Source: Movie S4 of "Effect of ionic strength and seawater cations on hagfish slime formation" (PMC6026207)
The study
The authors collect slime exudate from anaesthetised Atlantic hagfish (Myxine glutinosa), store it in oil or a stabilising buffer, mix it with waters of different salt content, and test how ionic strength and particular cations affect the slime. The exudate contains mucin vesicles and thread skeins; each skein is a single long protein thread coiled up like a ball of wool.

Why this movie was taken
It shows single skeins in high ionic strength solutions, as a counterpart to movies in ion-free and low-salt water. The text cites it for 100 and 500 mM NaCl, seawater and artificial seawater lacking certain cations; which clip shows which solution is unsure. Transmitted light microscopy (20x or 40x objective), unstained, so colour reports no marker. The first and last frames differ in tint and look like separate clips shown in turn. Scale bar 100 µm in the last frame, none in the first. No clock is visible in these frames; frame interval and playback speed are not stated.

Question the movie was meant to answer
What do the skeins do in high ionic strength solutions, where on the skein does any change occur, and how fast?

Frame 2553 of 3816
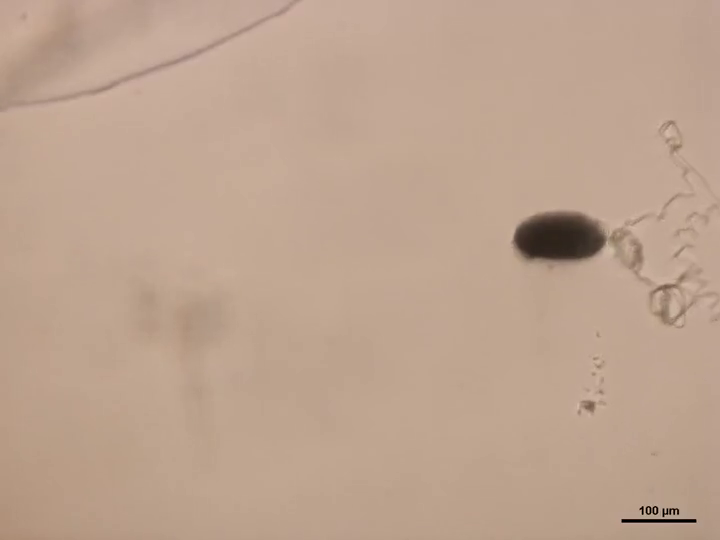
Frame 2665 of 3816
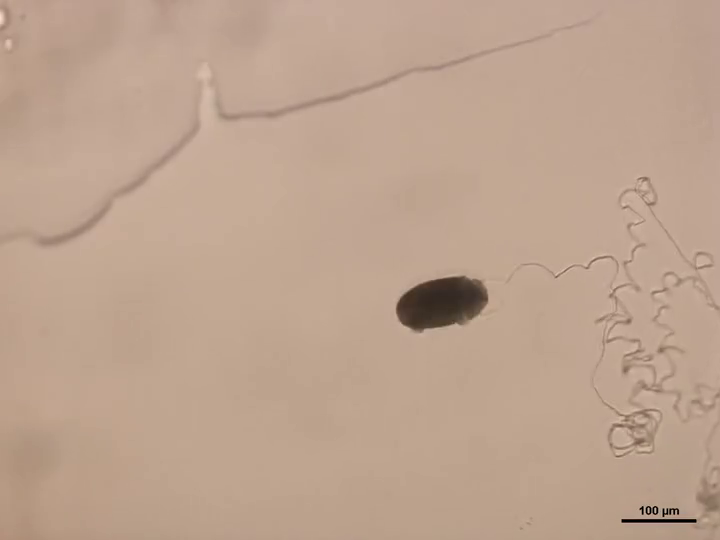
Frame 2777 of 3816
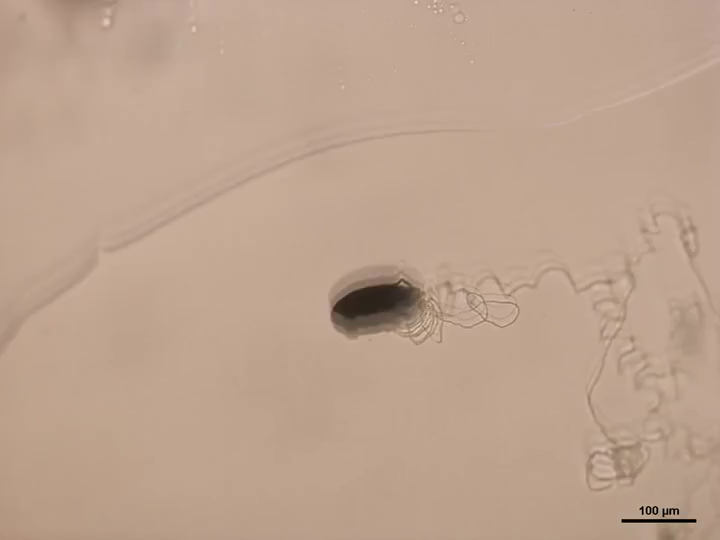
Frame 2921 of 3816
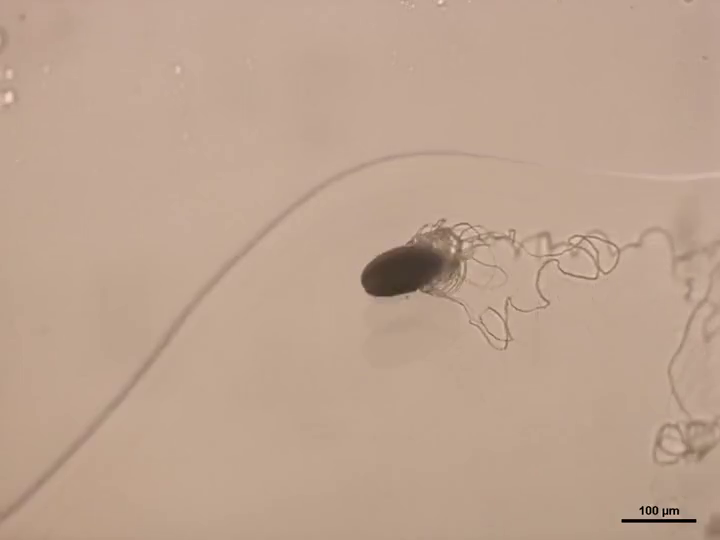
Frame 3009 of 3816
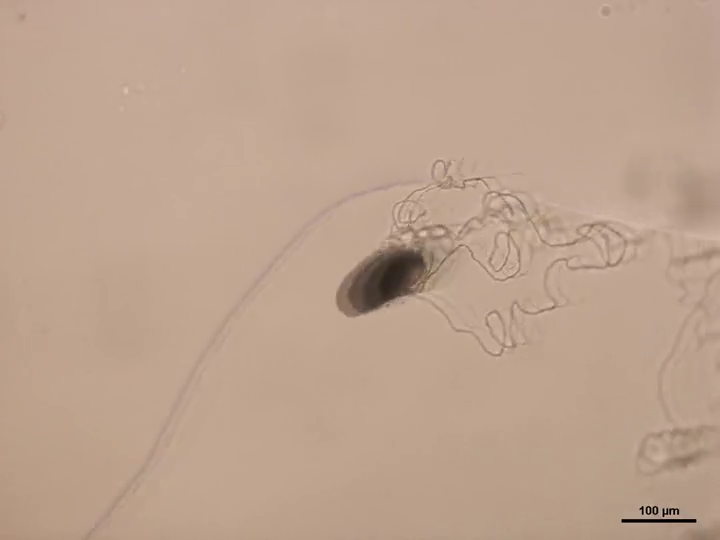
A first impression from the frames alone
Loops leave in packets that separate later, suggesting two strengths of adhesion. Seen: ring-like clumps detach as units, stay tethered by a slack strand, and some later open into rows of arcs. Another ring clump persists throughout. A second round follows when the crown breaks into successive clumps (2936-3077). Inference: glue between groups of loops fails before glue within a group, or packets follow structural units of the packing. Simple tangling of freed loops could also hold clumps together.

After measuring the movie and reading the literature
One stack of thread loops leaves, then opens
In one hagfish thread skein, one of seven groups of loops was seen to leave the skein still stacked and then open into a zigzag, but the movie cannot show that two strengths of glue are responsible.

The tests that would decide this claim could not be run: labelling the glue, measuring force on a packet, and counting loops per packet over many skeins. One test that could be run, whether drift of the skein triggers opening, came out against a simple yes. What follows is one skein in seawater lacking Na+ and K+.

A hagfish skein is one thread folded into several hundred staggered loops. The first reader proposed that loops come away in packets bound more strongly within than between. I could follow seven groups of loops. One left intact and opened later, one shed loop by loop, and five stayed bunched while in view.

The single positive event is real. At frame 2542 a tidy stack of parallel arcs lies at the open tip, with 6-8 strand crossings and none on background. It moves from 27 to 79 pixels from the tip while still bunched. Between 2598 and 2619 its match to its own shape falls to 0.39, the level of a wrong-object control, and it becomes a zigzag row. A neighbouring ring clump in the same frames still matches at 0.84, so blur does not explain it.

The cause is open. Skein and tangle separated by 52 pixels before the packet opened and only 21 during opening, and packet-to-clump distance hardly changed. The tether was wavy. Delayed pull, slow loss of glue or elastic relaxation all remain possible.

Other observations count against distinct packets. The crown stack at 2724-2738 sheds single loops. Two mini-clumps of two or three loops came off the crown bunched and did not open by the end. The persistent ring clump exists from the first frame, loosens and rotates, and could be a tangle. Group size runs from one to about eight, whereas a conical layer should hold about 25-33 loops (my arithmetic).

Loop stacks also appear in 100 mM NaCl and without Ca2+ and Mg2+. Movies S2 and S3 show dense swollen skeins and cannot test the point.

The source paper describes slow release from the apical end and a soluble glue, not packets; Fig 3 shows a zigzag thread and Fig 2 only whole skeins. The nearest paper I opened, PMC5550916, shows filaments bridging partly released threads and suggests adjacent loops stick. What is left as new is one time sequence of a stack leaving and then opening. Two glue strengths are one unproven reading, about 8% likely.

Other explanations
A. Two discrete adhesion strengths, weak between packets and strong within: about 8%. For: 1 of 7 groups left intact and opened later; two mini-clumps left or stayed bunched. Against: the crown stack of the same skein sheds single loops (2745-2843); group size runs from 1 to about 8; 25-33 loops would make one conical rotation (my arithmetic), so packets are not whole layers; one patchy glue predicts the same.
B. Entanglement of freed loops: about 25%. For: the persistent clump shows crossing rings and a loop swung across others; its origin is unseen (2535). Against, for the opening packet: orderly and parallel at the tip, opens without a knot.
C. Artefact of focus, blending or overlap in depth: about 5%. For: blended frames and the focus shift at 2542-2591. Against: packet 0.39 and clump 0.84 in the same frame, 2619.
Undecided: about 2%.

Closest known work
Nearest: PMC5550916 (opened): M. glutinosa skeins carry a water-soluble glue; SEM of a partly unravelled skein shows small filaments bridging thread parts; it also proposes that adjacent loops stick. Same: residual bonds between partly released loops. Differs: no packet that leaves intact and opens later; that single time sequence (1 of 7 groups) is all that is left as new.
PMC4931674 (opened): about 500 staggered loops in 15-20 conical rotations; E. stoutii loops 'leap off' once the glue dissolves. Same: loop-wise release from ordered packing. Differs: no grouped release.
PMC12752651 (opened): peeling resistance against drag. Differs: no grouped release in passages read.
PMC6026207 (source): slow apical unravelling only.
Bernards et al. 2014 and Fernholm 1981 are cited but were not found in the searches, so not read.

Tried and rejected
Drift as the shown trigger of opening: withdrawn after the pre-opening control, because distance grew more before opening than during it. 'Detachment not captured': corrected, since departure of the intact packet from the tip is measured, though its first release from the skein is not. Whole-frame template search: rejected because it jumped to unrelated places, replaced by a local search with wrong-object control. Release rate from skein area: rejected, area 2880-3352 px without trend usable against focus and tilt. Real-time rates: two other cards say '6x sped up', this one says nothing. Divalent-cation effect: not supported. Not possible here: loop counts at higher magnification, glue labelling, force, repeats in more skeins.

